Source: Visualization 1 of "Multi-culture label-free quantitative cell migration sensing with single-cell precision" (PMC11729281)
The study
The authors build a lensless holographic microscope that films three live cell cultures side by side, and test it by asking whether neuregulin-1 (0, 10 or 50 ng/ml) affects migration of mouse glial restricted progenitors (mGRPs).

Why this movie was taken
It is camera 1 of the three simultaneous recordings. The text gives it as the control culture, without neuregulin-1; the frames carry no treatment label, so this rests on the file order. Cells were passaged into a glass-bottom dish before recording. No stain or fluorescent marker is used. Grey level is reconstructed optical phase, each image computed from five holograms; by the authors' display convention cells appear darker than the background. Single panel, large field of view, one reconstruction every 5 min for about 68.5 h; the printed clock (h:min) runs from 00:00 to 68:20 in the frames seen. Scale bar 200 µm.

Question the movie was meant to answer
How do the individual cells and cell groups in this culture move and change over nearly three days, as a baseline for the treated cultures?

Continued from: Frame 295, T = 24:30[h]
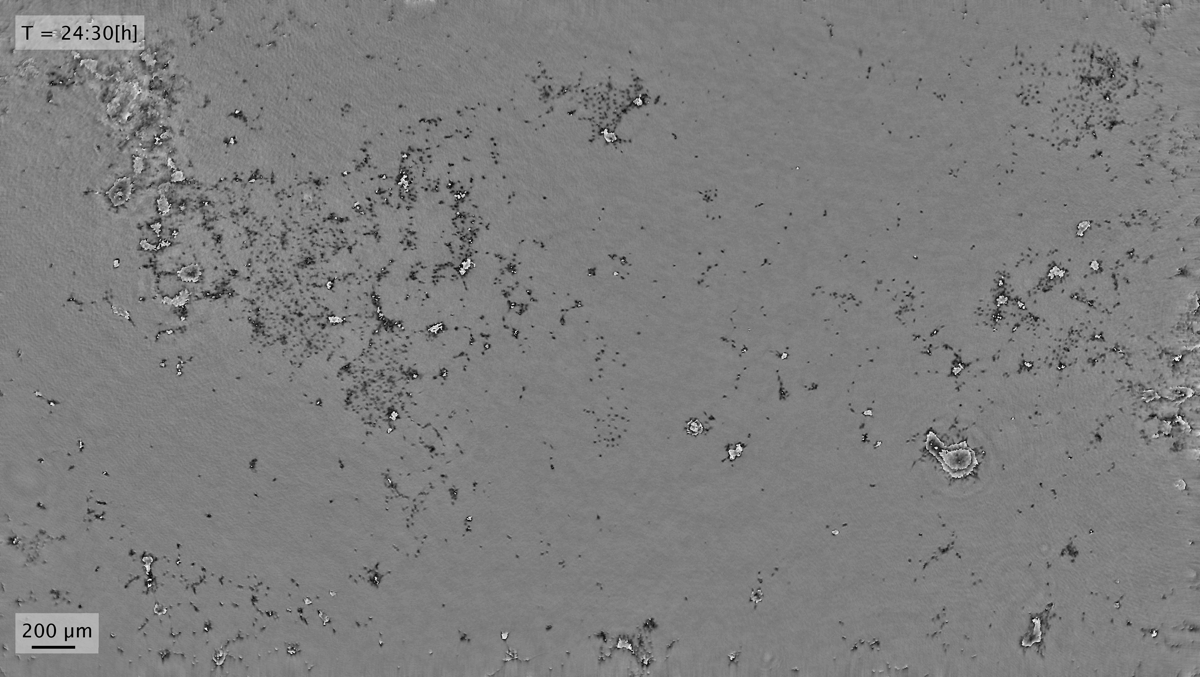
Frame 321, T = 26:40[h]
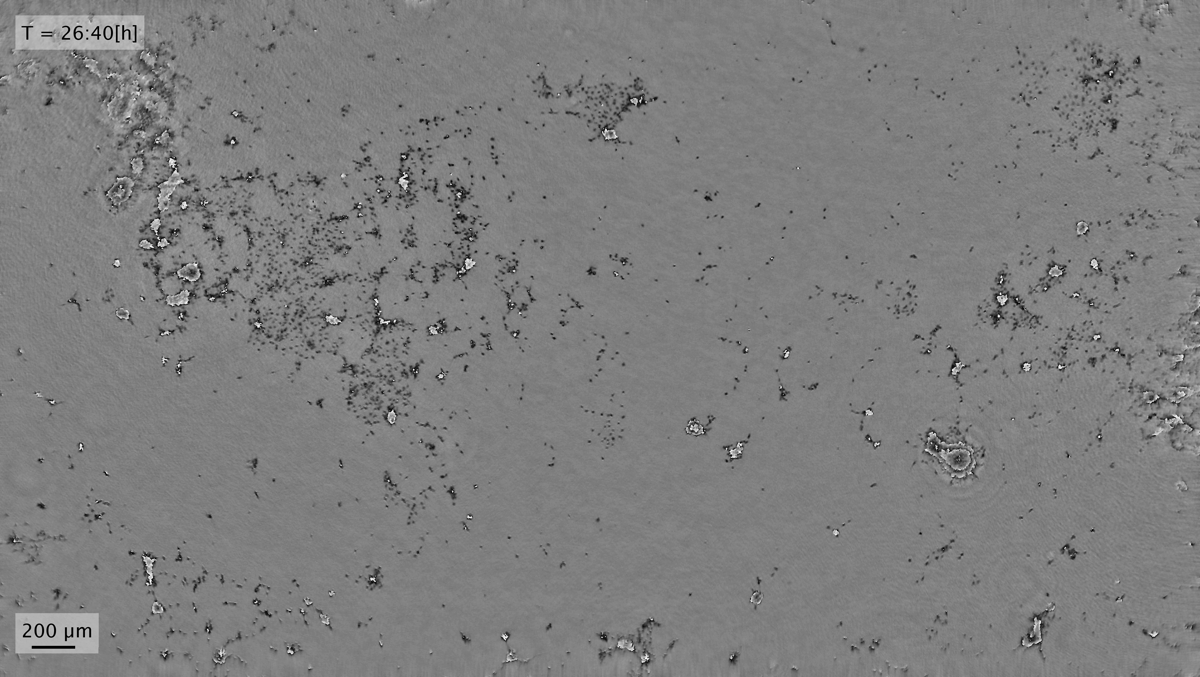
The contraction now brings neighbouring aggregates together as well as shrinking them. In the lower half of the thick mass, separate lumps facing the colony close the gap between them and join into one elongated, over-thick body, mostly by 25:40, and it then holds. Surface cells that touch probably form new cell-cell adhesions, and actomyosin tension then draws the lumps together; passive collapse of poorly attached material could look similar. Just below, an irregular body rounds up by the end.

Small groups on open substrate behave alike: a loose cluster of cells between the colony and the right-hand field gathers into one dark clump, and an elongated body shortens. One rounded clump instead broadens with darker extensions, so spreading has not stopped.

The rod-like left end of the curved chain continues the shortening seen at 24:30 and rounds into a small, compact body by 26:40, leaving a few cells trailing where the rod had been. Its cells probably gave up their hold along the arc and pulled in on one another. Colony cells shift only locally and its limits hold.

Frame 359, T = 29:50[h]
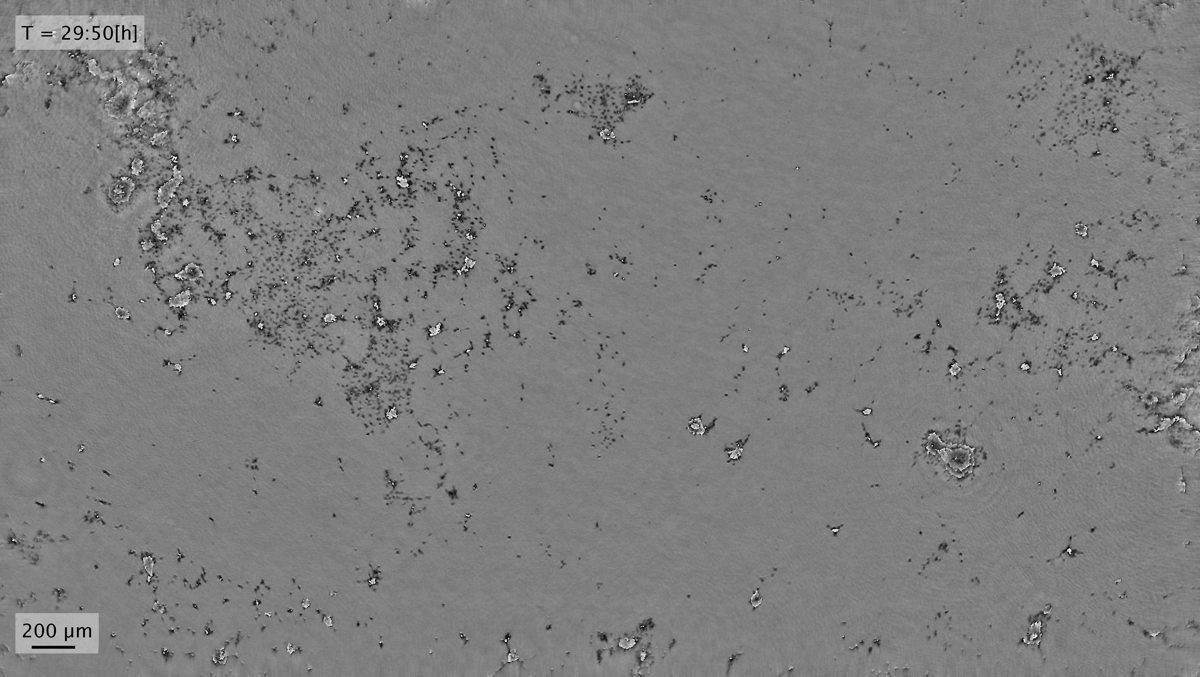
The balance between cohesion and spreading now varies from clump to clump, rather than tipping toward contraction everywhere. In the thick mass beside the large colony, the body formed by joining lumps stays in one piece but loses brightness, mostly after about 28:40. It has probably settled or flattened, so the joining has lasted while its thickness has not; a reconstruction change could also dim it.

In the right-hand field, the large mass stops shrinking: its footprint stays near 0.067 mm² while its bright area dims. The neck at its corner thickens into a lobe set off by a notch from the main body, so cohesion still shapes the mass though it no longer tightens. Small bodies remain around its edge. The rod-like left end of the curved chain stays a small, compact body, so its shortening was lasting.

Within the colony, the dense strand above the lower lobe partly loosens, while nearby cells shift only short distances. The outer limits still hold, with no collective advance.

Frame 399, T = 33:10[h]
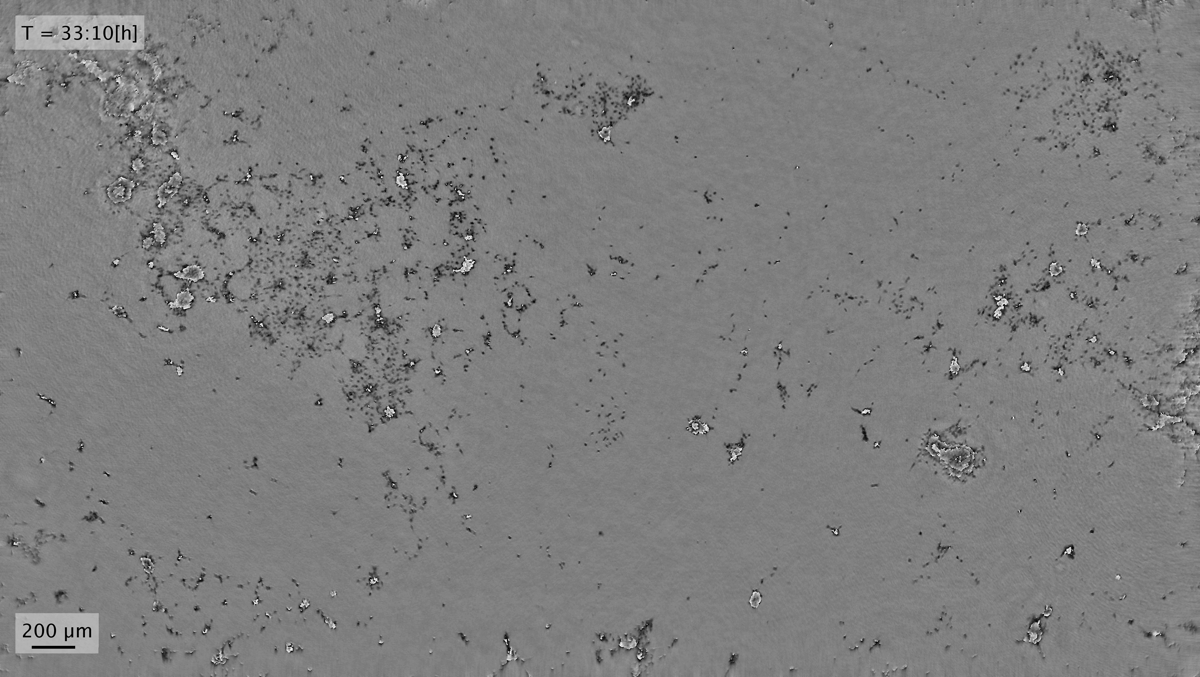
The culture stays mixed: some aggregates keep rounding while others begin to settle. In the right-hand field, the nested contours of the large mass turn ragged and its footprint widens slightly, by about 7%, while the side lobe stays attached. Its cells are probably slackening and gripping the dish again at the edges; partial collapse is also possible.

Near the bottom of the thick mass, two neighbouring bodies become smoother and more compact but stay separate, consistent with actomyosin tension rounding each one. The joined body above them dims further, supporting the settling suggested at 29:50. Beside the right-hand mass, two bodies joined by a thin link lose it between about 32:00 and 32:30; the upper one draws in its side process and is left as a dark, elongated form, probably because tension broke the contact. Clumps in the upper-right group lose some of their bright centres.

Colony cells regroup over short distances, and its outer limits still hold.

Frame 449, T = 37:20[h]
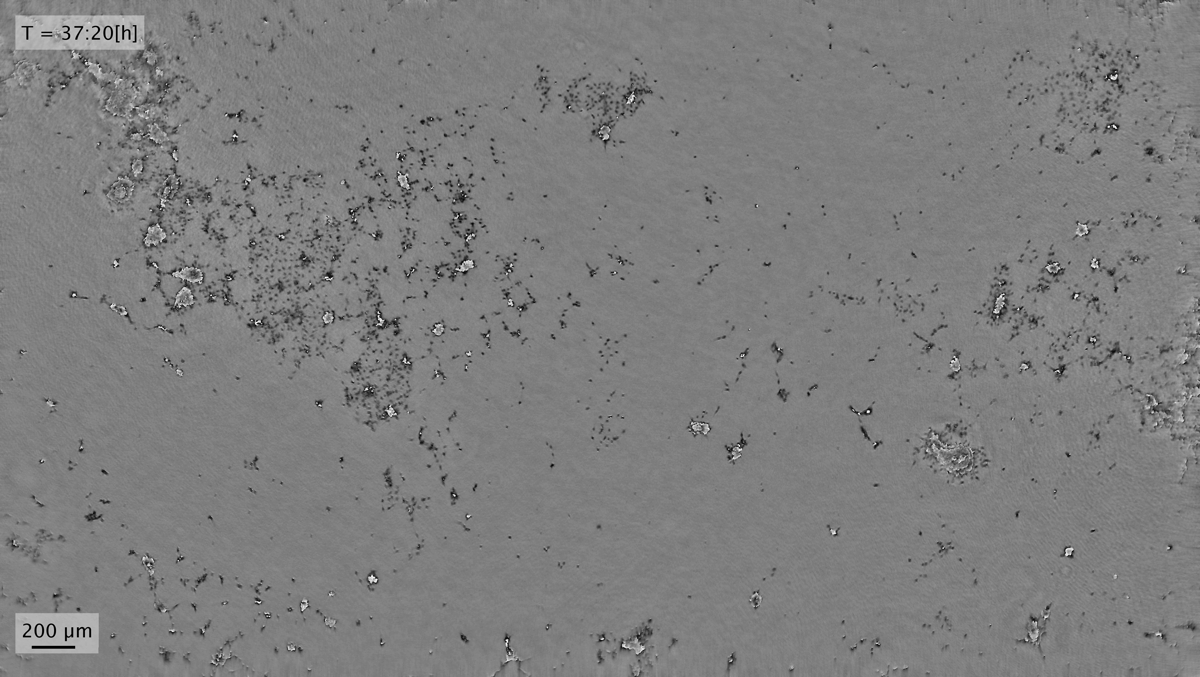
The progenitors now shift toward spreading in the largest aggregates, with cells apparently emerging at their edges. In the thick mass, the elongated body facing the colony breaks up into a dim patch with many small dark bodies from about 35:20, and similar bodies fill much of the space toward the colony. Cells there are probably gripping the dish and crawling out of the aggregate, blurring the sharp colony edge I described at 16:40; thinning could also reveal cells already present. The large mass in the right-hand field likewise grows dimmer and more granular while keeping the ring of small bodies that has surrounded it since about 11:10, which favours gradual flattening over sudden collapse.

Sparse cells also reach out: remnants of the curved chain become linked by thin strands, and two bodies left of the right-hand mass extend toward each other, probably through processes. Cohesion persists elsewhere, as a compact lump lower in the thick mass brightens and some isolated elongated bodies shorten. The colony's outward-facing limits still hold.

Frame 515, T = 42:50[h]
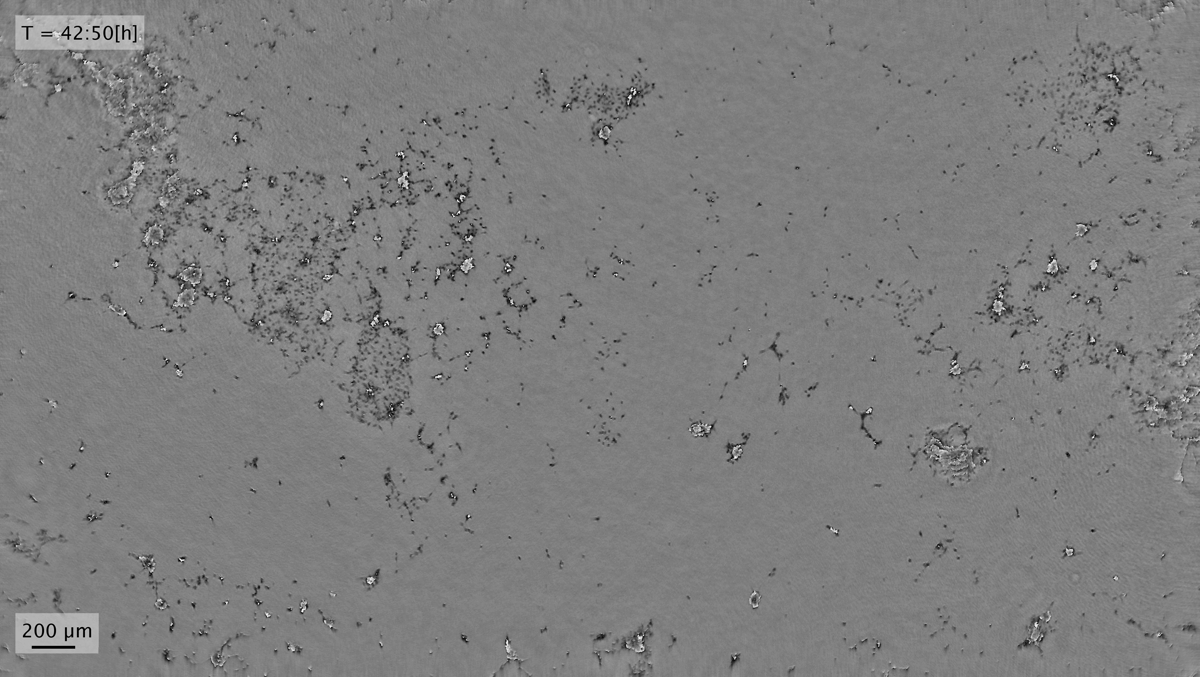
Cells in neighbouring aggregates again pull together at the outer side of the thick mass, while other aggregates and parts of the colony keep spreading. A small body there enlarges and lengthens toward a larger one from about 40:00, and the two form one elongated, over-thick body by 42:00, probably through new adhesions under actomyosin tension. Lower down, the paired bodies facing the colony become dimmer and more ragged, consistent with settling or cells leaving. Cells in the colony's lower lobe become more evenly spaced as its lowest bright clump fades, suggesting that contacts there loosen again.

Sparse cells reinforce their links. The two bodies left of the right-hand mass join into a continuous branched strand, and another farther left extends several thin processes. At the right-hand mass, cells of the fringe join into a thin arch around a clear gap along its upper edge from about 40:00, so single cells there are making contacts; the mass itself keeps flattening. The colony's outer limits still hold.

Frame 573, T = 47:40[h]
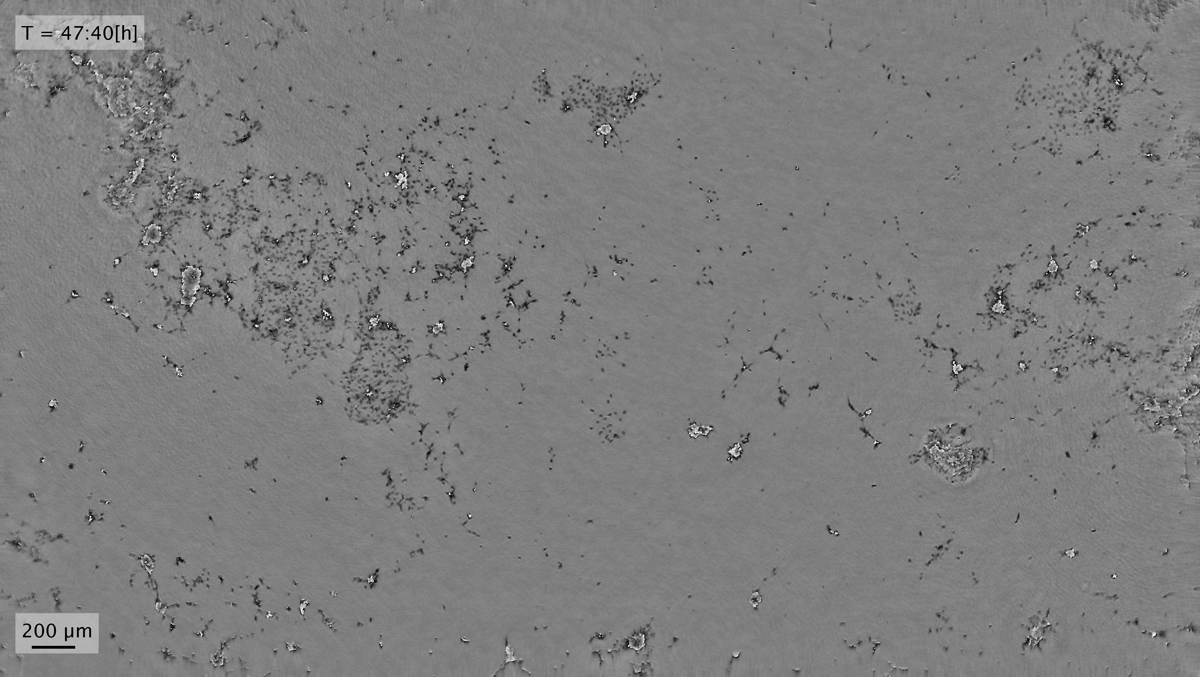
Adhesion and tension now clearly win at the lower end of the thick mass, where the paired bodies facing the colony fuse. They meet by about 43:40, their cleft fills, and by 45:20 they form one smooth, over-thick oval that then narrows. This corrects my 42:50 reading: their dimmer, ragged state did not lead to lasting settling. Surface cells probably formed new cell-cell adhesions, and actomyosin tension then compacted the joined aggregate, although detachment from the dish could help it round up.

Just above the colony, the opposite balance appears. A compact body loses its bright centre by about 44:20 and joins a neighbouring branched group, and the cells then form a loose, curved cluster, consistent with spreading and crawling. Contacts in the curved chain fail again, as its thin links disappear and leave separate bodies, probably through process retraction. Colony cells shift only locally, and its outward-facing limits still hold.

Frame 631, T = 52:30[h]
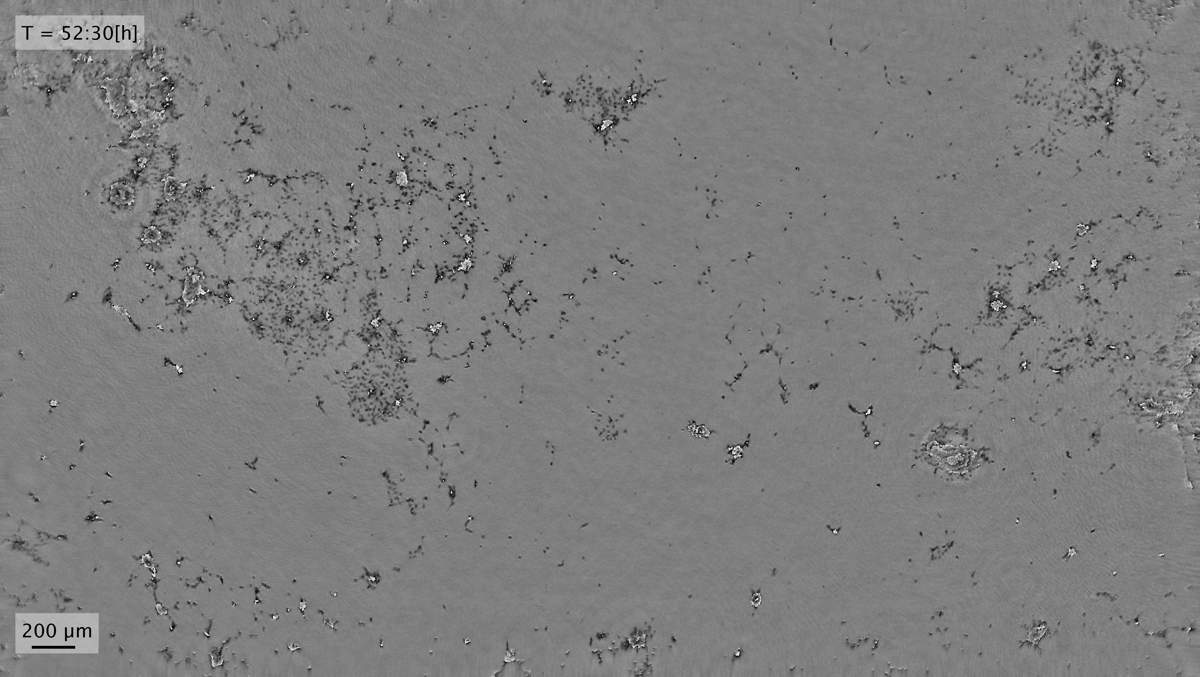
The balance at the lower end of the thick mass tips back toward spreading, as the fused oval comes apart at its edges. It stays smooth until about 49:20, turns ragged by 51:00, and by 52:30 is a smaller, irregular bright core among scattered dark bodies. Cells there are probably gripping the dish and crawling out while the core thins, though partial collapse is possible. The compaction I called a clear win at 47:40 was therefore temporary.

Elsewhere, the thick body in the small upper group loses its rounded form and darkens, consistent with renewed settling, and the curved cluster above the colony loosens into separate bodies. The right-hand mass hardly changes: it stays low and granular, with the same fringe and footprint.

Cohesion still acts locally: cells along the colony's upper edge join into a strand, one clump nearby rounds up, and remnants of the curved chain form an elongated, thick body by 50:00, probably through renewed contacts. The colony's outward-facing limits still hold.

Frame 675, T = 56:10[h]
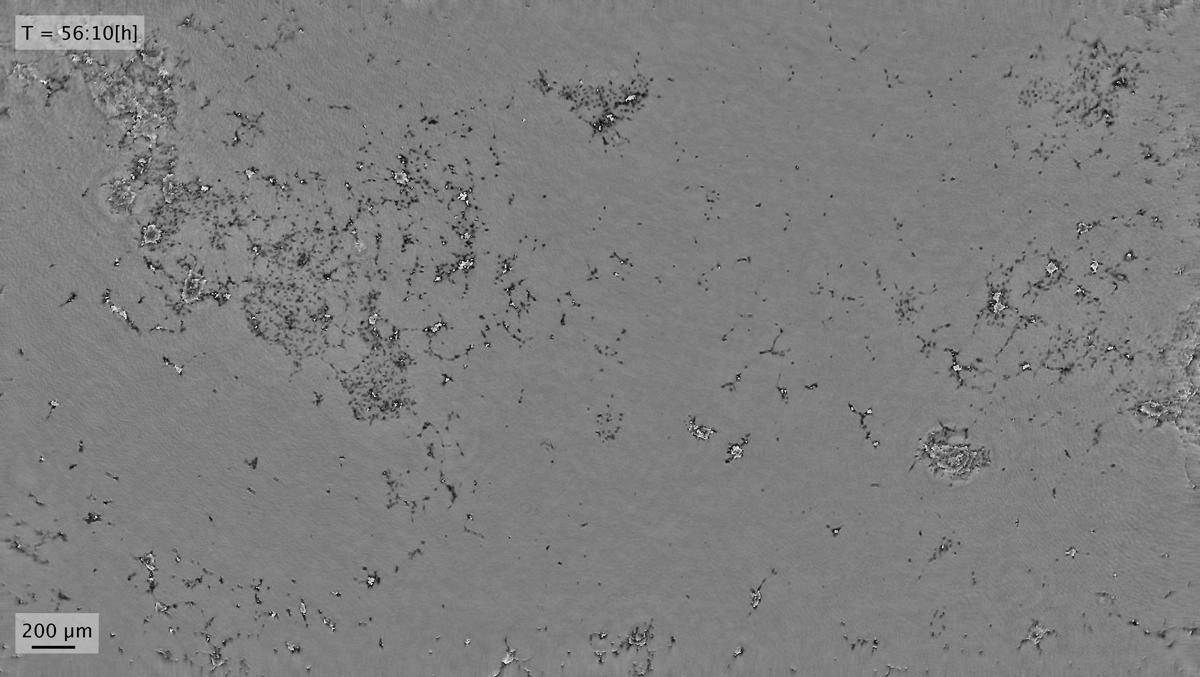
The balance shifts further toward spreading around the thick mass and the colony's upper edge. In the upper thick mass, well-defined bright lumps and the gaps between them give way to a broader, granular sheet, gradually from about 53:40. Cells there are probably strengthening their grip on the dish and crawling into the gaps; crumbling of poorly attached material could look similar. Small dark bodies also accumulate between the mass and the colony, supporting movement out of the aggregates.

The cohesion I noted along the colony's upper edge was brief: the strand breaks into separate clumps, and the nearby rounded clump, still bright at 55:00, shrinks to a small core with dark extensions by 56:10. On the open substrate, a compact body near the bottom of the culture makes a thin link, about 100 µm long, to a small neighbour.

The right-hand mass keeps its fringe and spreads slightly, while cells along the arch at its upper edge stretch out thin processes, which fits slow settling with live, gripping edge cells. The irregular core lower in the thick mass persists, and the colony's outward-facing limits hold.

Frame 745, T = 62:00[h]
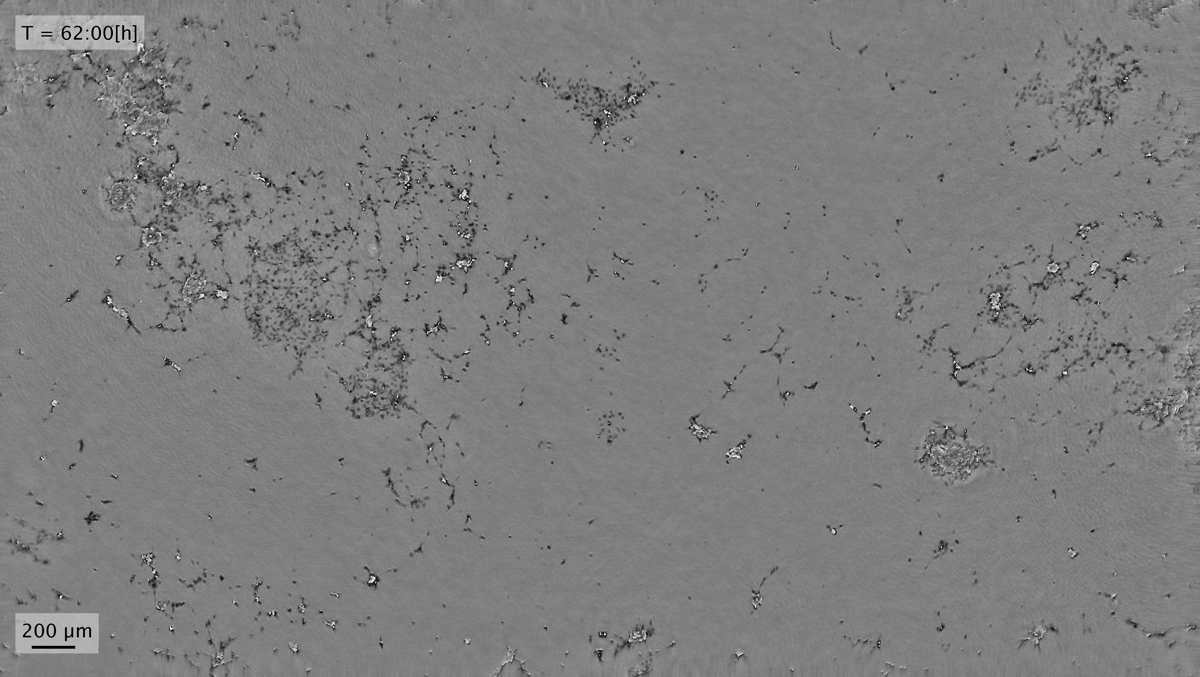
The progenitors again divide into evenly spaced and clustered areas, now with a sharper boundary between them. In the left-central colony, cells leave a dense knot and fill out a uniform patch, mostly by 59:00, and by 62:00 the patch stands apart as the ground around it thins. Contact repulsion could set this spacing, while cells outside it probably retract or crawl toward clumps. The cells I described accumulating between the thick mass and the colony at 56:10 therefore did not become a lasting outflow.

In the upper thick mass, the broad granular sheet partly draws back into a narrower, lumpy body, consistent with renewed tension, although poorly attached material could also shrink. The right-hand mass holds its footprint and fringe but loses its last clear contours and becomes evenly granular, so its thickness probably keeps falling as cells settle. Nearby, a branched clump becomes joined to a separate short row of cells by a curved strand some 250 µm long. That length suggests a chain of cells linked by processes more than one cell's extension. A scattered group gathers more tightly. The colony's outward-facing limits still hold.

